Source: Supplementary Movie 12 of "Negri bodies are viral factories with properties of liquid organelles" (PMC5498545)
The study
The authors examine Negri bodies, the cytoplasmic inclusions where rabies virus transcribes and replicates its RNA. They film them in infected cells and also make inclusions without virus, by expressing only a few viral proteins.

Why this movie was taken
It belongs to the virus-free tests. Live BSR-T7/5 cells (a hamster BHK-21 clone making T7 RNA polymerase) were co-transfected with plasmids for the rabies nucleoprotein N, the phosphoprotein P fused to mCherry, and the matrix protein M. Earlier work showed that N and P together form cytoplasmic inclusions; here M is added. Imaging was about 24 h after transfection. The single grey-scale panel presumably shows P-mCherry (brighter means more P). The text says M was fused to GFP, the movie legend says only M; no separate M channel is evident. The printed clock runs from 0 to 4 min 59 s, apparently one image per second. Scale bar 5 µm. The last frame is black apart from clock and scale bar.

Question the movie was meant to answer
When M is present with N and P, how do the inclusions behave over time, and does any material leave them?

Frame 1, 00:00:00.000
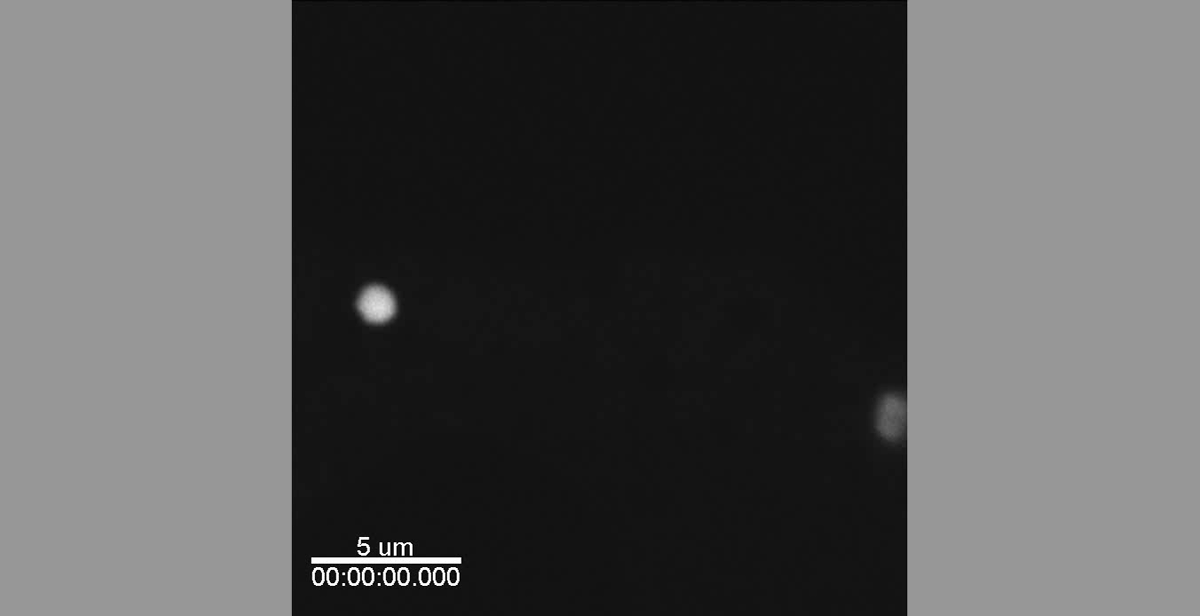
N and P have gathered into compact cytoplasmic inclusions in this cell, the minimal virus-free counterpart of Negri bodies. N normally wraps viral RNA, and also cellular RNA when expressed alone. P is a multivalent partner that binds both N-RNA and RNA-free N and, in infection, tethers the polymerase L. Many weak N-P contacts probably let the proteins condense without a membrane, concentrating the replication machinery. In infected cells, newly made nucleocapsids must leave this compartment, and M condenses them and drives budding at the plasma membrane. Here there is no genome, L or glycoprotein, so the test is whether adding M changes the inclusions or lets N-P material leave.

At the start, P-mCherry is strongly concentrated in one round inclusion about 1.3 µm across, with almost no visible signal in the surrounding cytoplasm. The circular outline and fairly even filling fit a liquid body shaped by surface tension, though a single still cannot exclude a round solid aggregate. A second, dimmer inclusion is cut off at the field's edge; it looks elongated, perhaps because it lies out of focus or is two touching bodies. No particles are seen leaving either one, and M's own location cannot be read from this signal.

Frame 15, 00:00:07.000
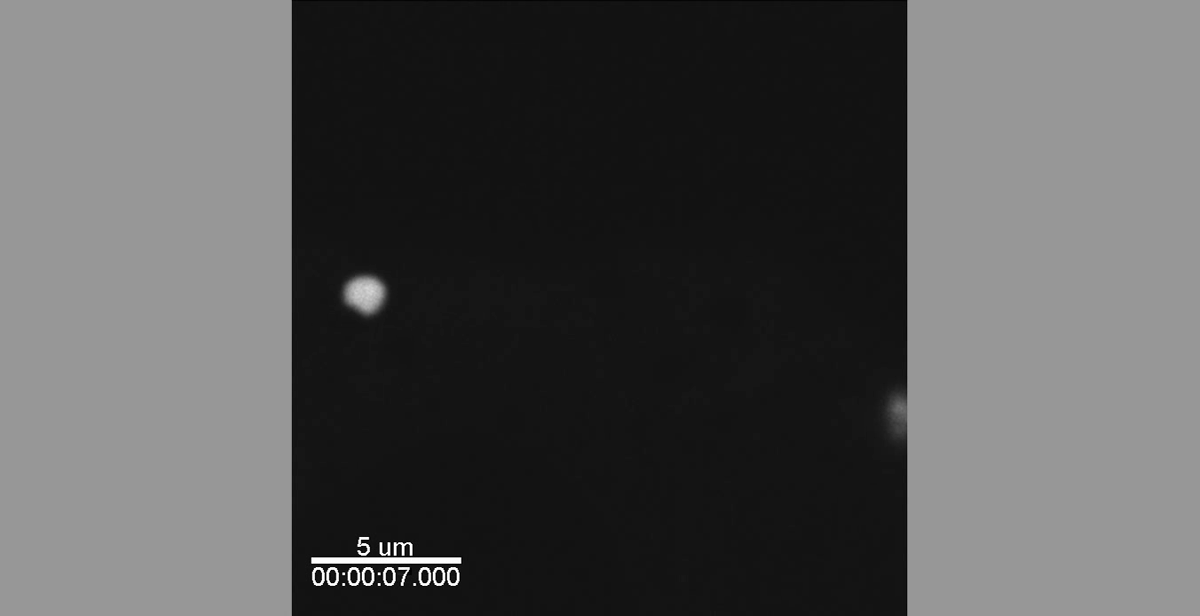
The inclusion deforms and recovers within seconds, behaving like a soft, fluid body that something in the cytoplasm is pushing or pulling. It stays compact for the first 4 s, with only slight changes of outline. By 6 s it has an indentation with a small knob beside it, and 1 s later the notch has largely filled, leaving a blunt point. Surface tension probably drives this rounding, which favours a liquid over the rigid aggregate considered earlier, although rotation or tilting of an irregular body could contribute.

The inclusion also shifts by about 0.5 µm, mostly after 4 s, with the knob on its trailing side. Cytoskeletal forces or a passing organelle could both move and dent it. The dimmer inclusion shifts the opposite way, out of the field, so stage drift alone cannot explain the motion. No P-mCherry material has detached: the knob remains attached and is being reabsorbed. M's contribution cannot be judged without an N-P comparison.

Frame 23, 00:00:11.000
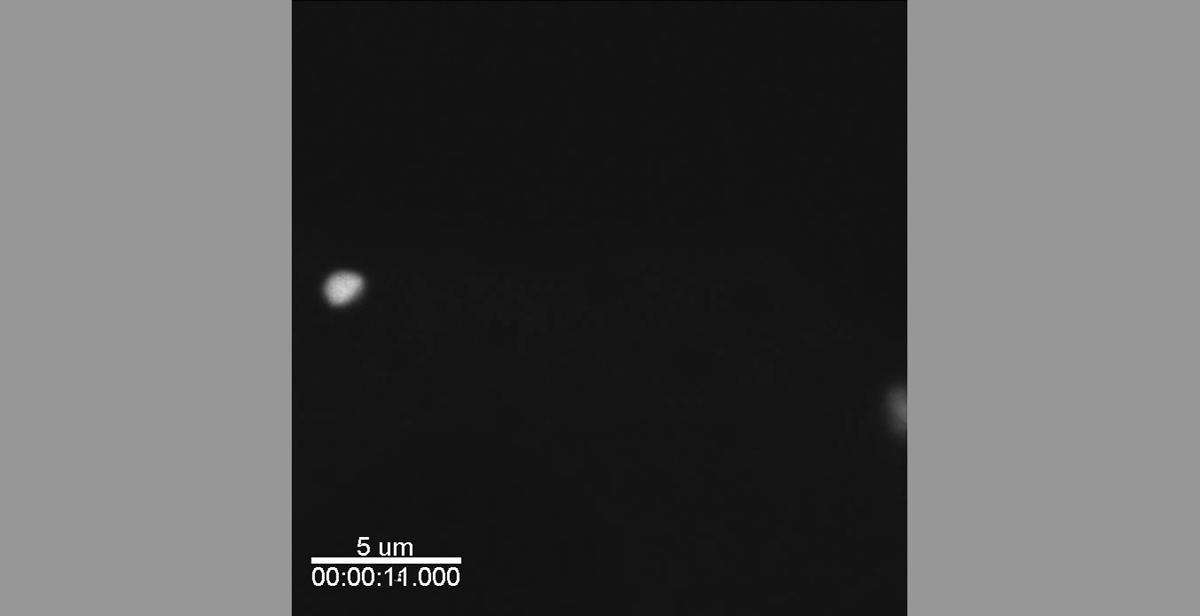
The inclusion keeps moving through the cytoplasm and is reshaped on the way, which still fits a soft body being pulled or squeezed by its surroundings. It travels about 0.7 µm in the same direction as before, most of it in one step of roughly 0.4-0.5 µm between 9 and 10 s, while the dimmer inclusion barely moves. That uneven, local motion points to an intermittent force, probably motors, cytoskeletal movement or a passing organelle, rather than stage drift or diffusion alone.

The inclusion does not settle into a circle. At 8 s it is drawn out, with a new corner and a flattened side; it then fills out to an oval and stays slightly tapered on its trailing side. The rounding described earlier was therefore incomplete: either forces keep disturbing a liquid, or an irregular body is partly rotating. No P-mCherry particle separates, so there is still no visible release with M present.

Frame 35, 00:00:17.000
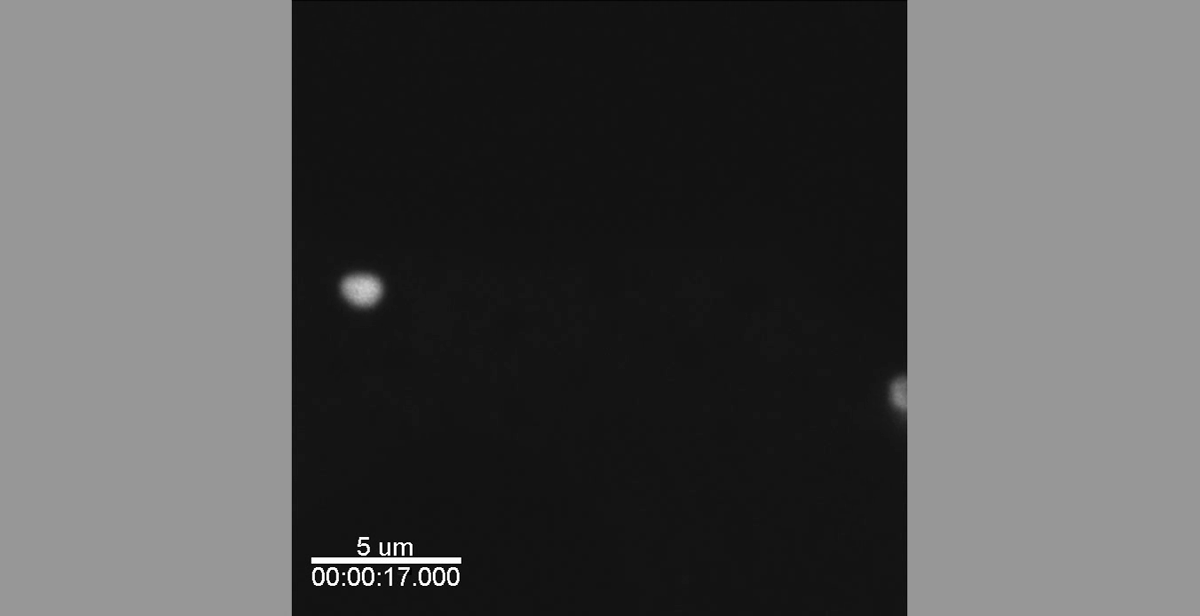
The inclusion reverses course and keeps changing shape, which fits a soft body jostled by changing cytoplasmic forces better than steady transport toward one target. After a brief pause it travels about 0.6 µm back toward the dimmer inclusion, with a quick step of roughly 0.3 µm between 14 and 15 s. Opposing motors or shifting cytoskeletal contacts could cause this, but neither is labelled.

One side flattens at 12 s, the body becomes a blunt brick about 1.4 times longer than wide by 15 s, and its long axis tilts the other way at 16 s. By 17 s the corners have smoothed into an oval of about 1.3. The smoothing supports liquid-like behaviour, although tumbling of an irregular body could contribute.

The dimmer inclusion moves about 0.5 µm sideways to this path and sharpens, probably by entering the focal plane; a darker patch now shows at its cut-off edge, perhaps an indentation or a P-poor pocket. No P-mCherry particle is seen leaving either inclusion.

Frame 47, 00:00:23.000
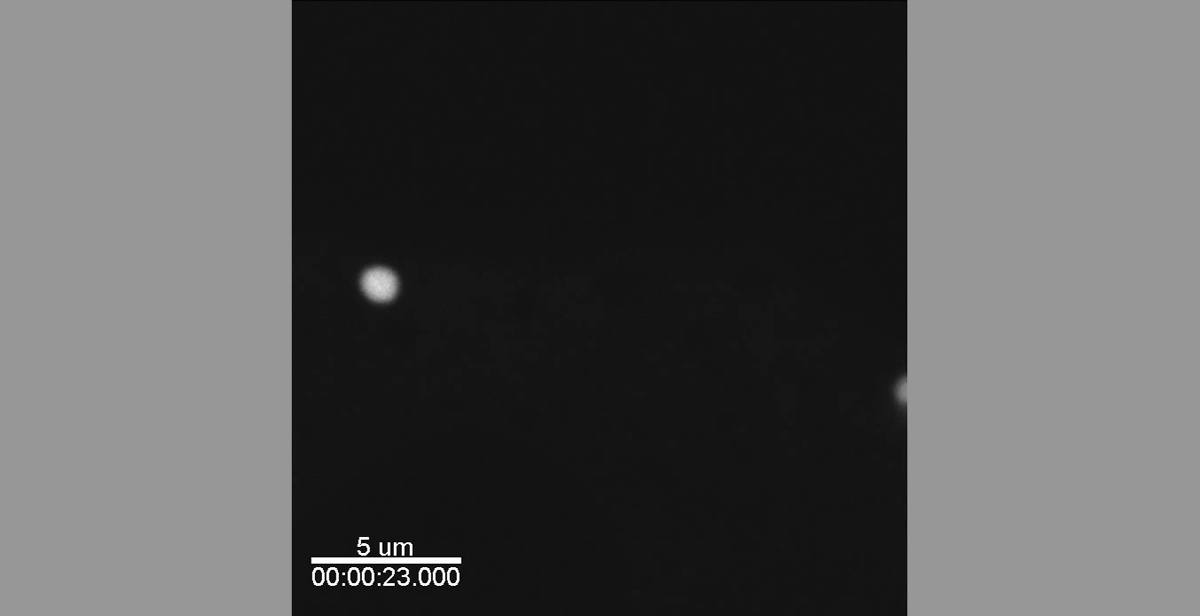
The inclusion relaxes from an oval to a nearly circular outline, as expected if N-P material flows and surface tension reduces its surface. Most of the change takes about 2 s, from 17 to 19 s. Slight corners and a mild widening return at 21-22 s, then smooth out by 23 s. Turning an elongated body end-on could give the same round profile, so this supports fluidity without proving it.

The inclusion meanwhile continues toward the dimmer one, by about 0.6 µm overall. It creeps until 20 s, slips back slightly at 21 s, then advances roughly 0.3 µm in the final second. Such stop-and-go motion still suggests changing cytoplasmic forces. This time the fast step leaves the inclusion round, so displacement need not deform it.

The dimmer inclusion slides slightly farther out of the field, and its dark patch fades within a second, arguing against a stable P-poor pocket. With M present, still no P-mCherry particle visibly leaves either inclusion.

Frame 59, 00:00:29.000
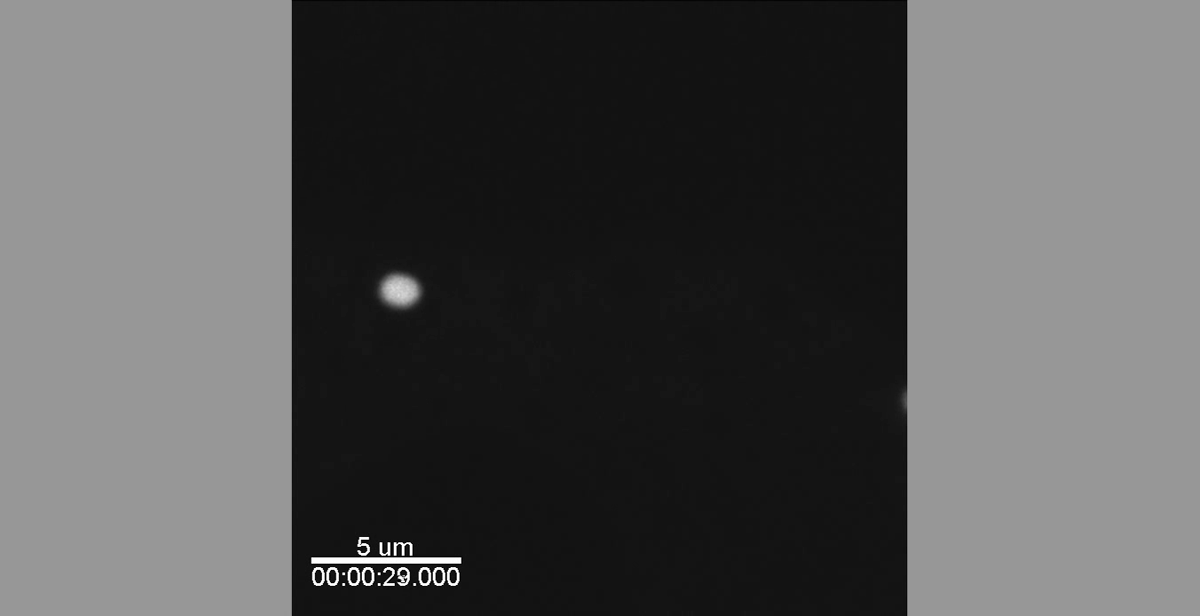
The inclusion keeps heading toward the dimmer one, adding about 0.7-0.8 µm and bringing its mostly one-way travel to roughly 2 µm in about 17 s. That persistence weakens the earlier preference for random jostling: a biased force, such as intermittent motor pulling, cytoplasmic flow or slow movement of the whole cell, is now at least as likely. Progress is still uneven, with a slight sideways detour at 25 s, the fastest movement (about 0.3 µm per second) from 26 to 28 s, then slowing. The dimmer inclusion slips mostly out of the field by 25 s, before that run, so shared drift cannot explain all the motion.

The inclusion stays nearly round with faint, shifting corners, then becomes an oval by 29 s, about 1.2 times longer than wide and roughly aligned with its travel. Stretching or squeezing of a soft droplet fits, as does tilting. No P-mCherry particle leaves it, although very small or P-poor material would escape detection.

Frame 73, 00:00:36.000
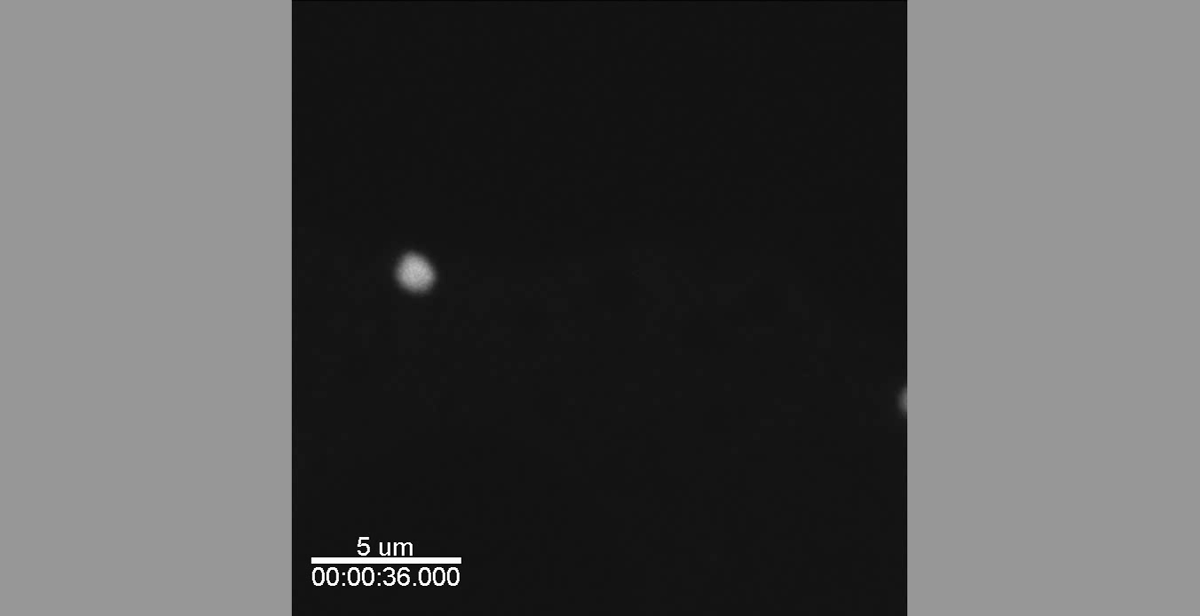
The inclusion breaks off its steady one-way travel, which argues against a constant pull or flow toward the dimmer inclusion and returns weight to locally changing forces. From 29 to 34 s it wanders back and forth within about 0.4 µm. It then makes a quick run of roughly 0.6 µm in 2 s, largely sideways to its earlier course, while the dimmer inclusion edges only slightly back into the field. A motor switching tracks or a push from an unlabelled organelle could cause this turn.

The body stays a blunt oval, about 1.25 times longer than wide, until 33 s. It becomes nearly circular at 35 s as the run begins and is drawn to a blunt point on one flank by 36 s, as a soft droplet would be if rounding competed with local pushing or pulling. P-mCherry signal first weakens at 34 s on the side facing the coming run, is lowest across the whole inclusion at 35 s, and has begun to return by 36 s. Tilting or a brief rise or fall through the focal plane explains this better than loss of P, because no fragment separates and the cytoplasm does not visibly brighten.

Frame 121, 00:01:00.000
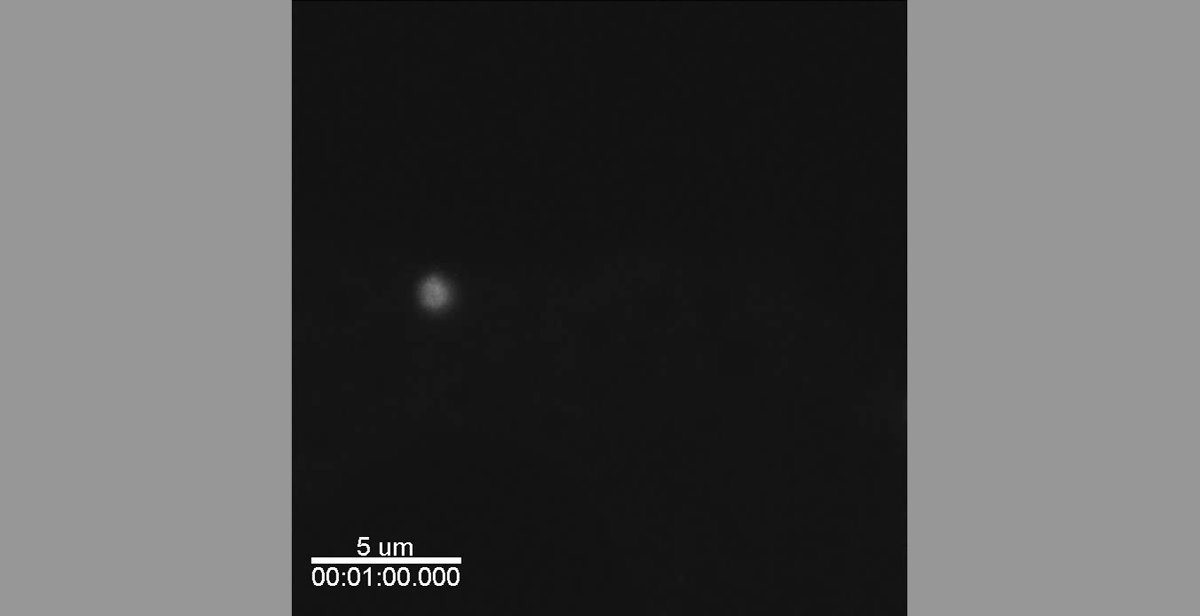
The inclusion rounds up again, then probably drifts out of the focal plane while still moving through the cytoplasm. The blunt point seen at 36 s is gone by 40 s, leaving a nearly circular, evenly filled body. This fits relaxation of soft N-P material under surface tension, although rotation remains possible. P-mCherry signal has also recovered by then, which supports focus or tilt rather than loss of P as the cause of the dimming at 34-36 s.

Between 40 and 44 s the inclusion moves about 0.6 µm away from the dimmer one, and its signal drops as its edge blurs. It then wanders slowly until 56 s, before moving roughly 0.6 µm back by 60 s. The signal does not fall smoothly: it partly recovers near 54 s, is lowest at 59 s at under a third of its earlier level, and has started to rise again at 60 s. Such swings suit vertical movement better than bleaching, which cannot reverse.

The dimmer inclusion is lost at the field's edge by 39 s, while the main one is still bright, so its disappearance is not evidence of a shared change of focus. Partial dissolution is unlikely, since the cytoplasm does not brighten, but it is not excluded. No P-mCherry particle separates; faint release would now be harder to detect.

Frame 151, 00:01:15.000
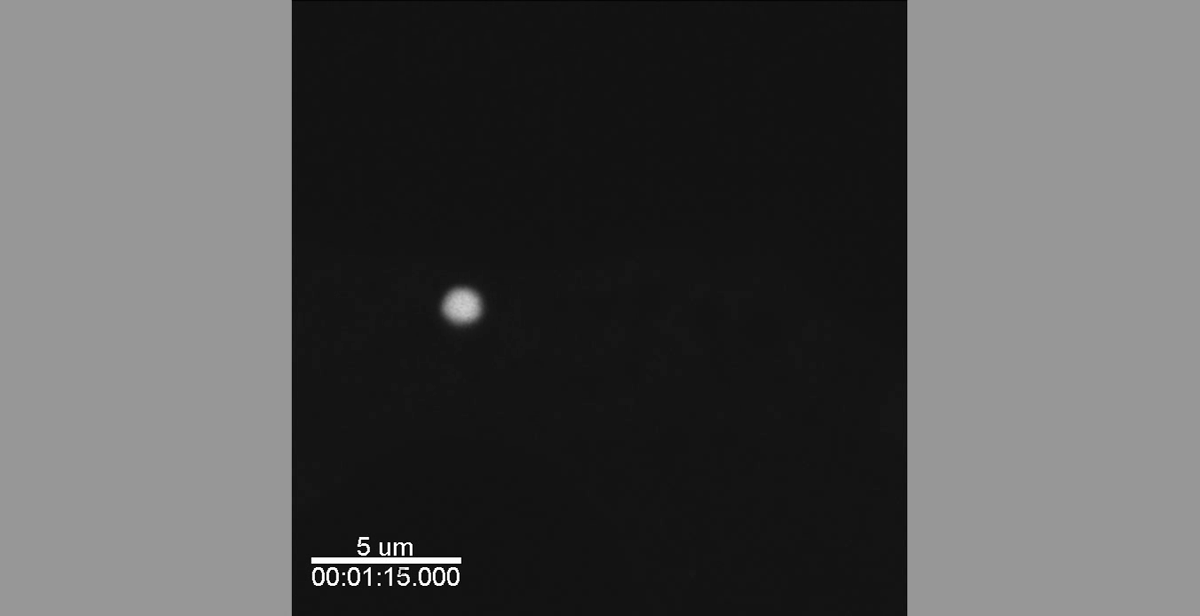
The P-mCherry signal returns to the inclusion and its edge sharpens, so the earlier fading was mainly loss of focus. This makes partial dissolution or bleaching unlikely as its main cause. The signal rises until 65 s, dips to 70 s, and is strongest at 74-75 s. With no second inclusion left in view, it cannot be told whether this body moves vertically by itself or the whole cell shifts in height.

The inclusion advances about 0.8 µm by 65 s, slips back about 0.3 µm by 68 s, then resumes between 70 and 75 s, for a net 1 µm farther along its earlier direction. Intermittent motor or cytoskeletal forces remain plausible. Meanwhile it becomes lopsided at 68-70 s, with a weaker, indented-looking flank, then an oval about 1.3 times longer than wide at 72 s, and nearly circular at 75 s. Recovery in about 3 s fits a liquid body, although tumbling could contribute. No P-mCherry particle separates, even when the inclusion is back in focus.

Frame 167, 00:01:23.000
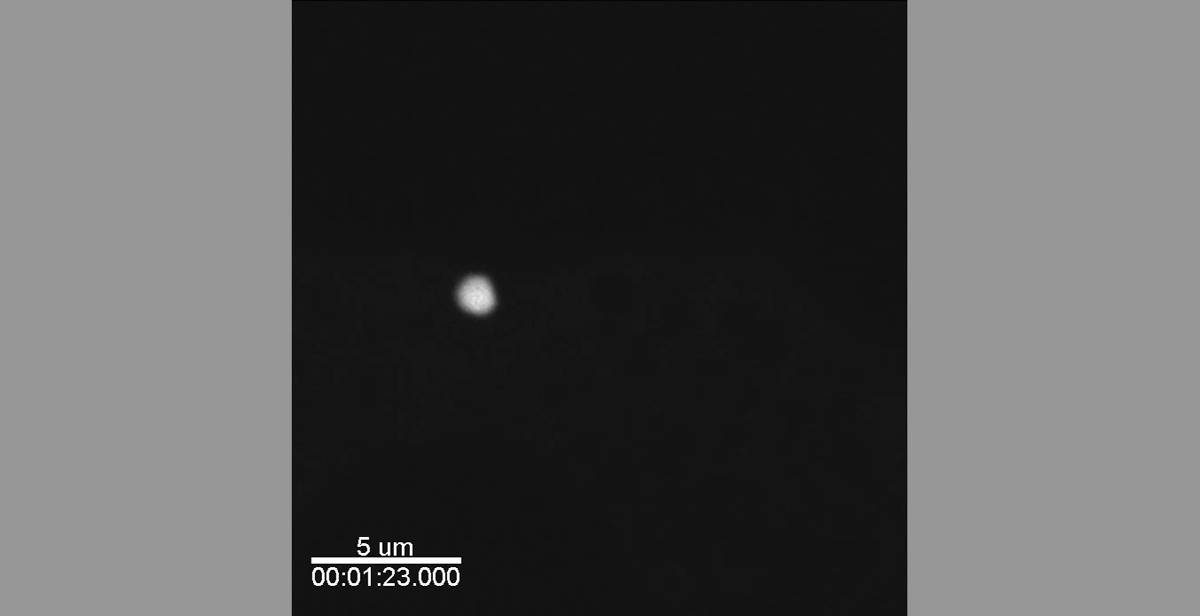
The inclusion is deformed as it moves and rounds up when it pauses, as a soft N-P droplet pushed or squeezed by nearby structures would. It steps about 0.4 µm between 76 and 78 s and becomes an oval, roughly 1.2 times longer than wide. Its long axis lies oblique to the step, so squeezing against an unlabelled neighbour fits better than simple pulling along its path. It then stays almost in place, and by 82 s the outline is nearly circular.

From there it slips back about 0.25 µm and advances about 0.3 µm in the last second, when one flank flattens and a blunt corner appears. Linked motion and deformation point to external force, although a turning irregular body could look similar.

The P-mCherry signal rises to 78 s and stays strong, supporting the earlier focus explanation over bleaching or dissolution. Even with the body this sharp, no P-mCherry particle detaches.

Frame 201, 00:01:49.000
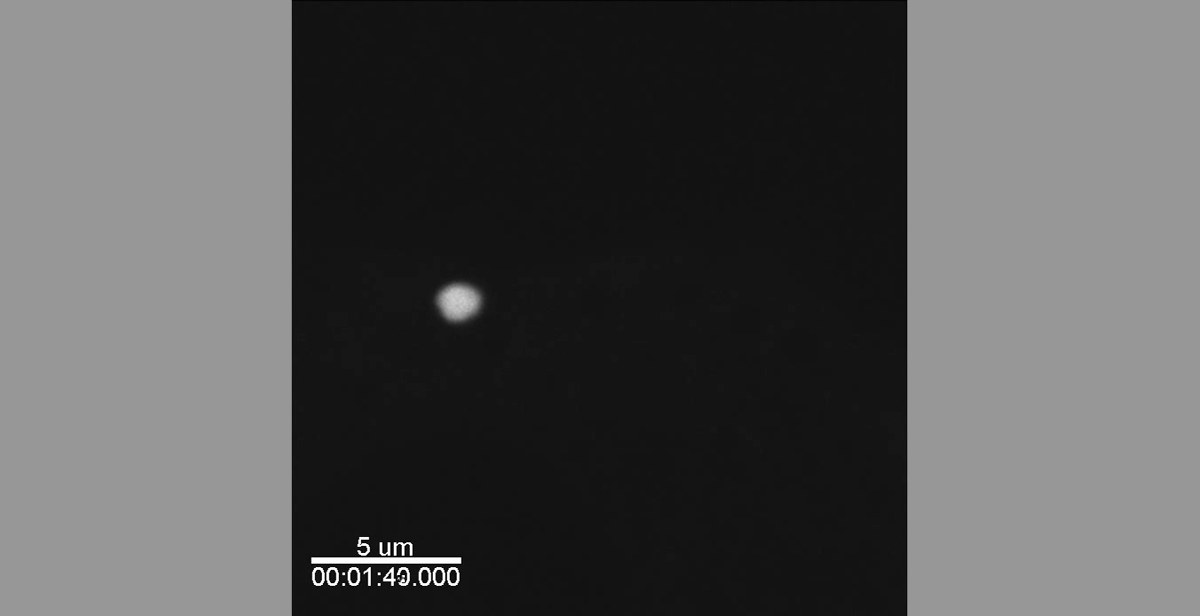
The inclusion drifts, reverses and changes shape again, so soft N-P material pushed by changing local forces remains the best reading. It creeps about 0.5 µm over the first 9 s. After about 94 s it turns back sharply, covering about 0.4 µm in 3 s, and then moves a similar distance in a new direction by 100 s, the time that frame order gives for this smudged clock reading. Intermittent motor pulling or an unlabelled neighbour could produce these turns.

The blunt corner seen at 83 s relaxes to a nearly circular outline by about 88 s, but an angular flank appears at 90-92 s. During the fast reversal the body becomes an oval, about 1.3 times longer than wide at 97 s and oblique to its path, which suits squeezing, although tilting could look the same. By 100 s it has begun to shorten again, to about 1.2. The slight dimming need not mean loss of P. No P-mCherry particle visibly detaches.

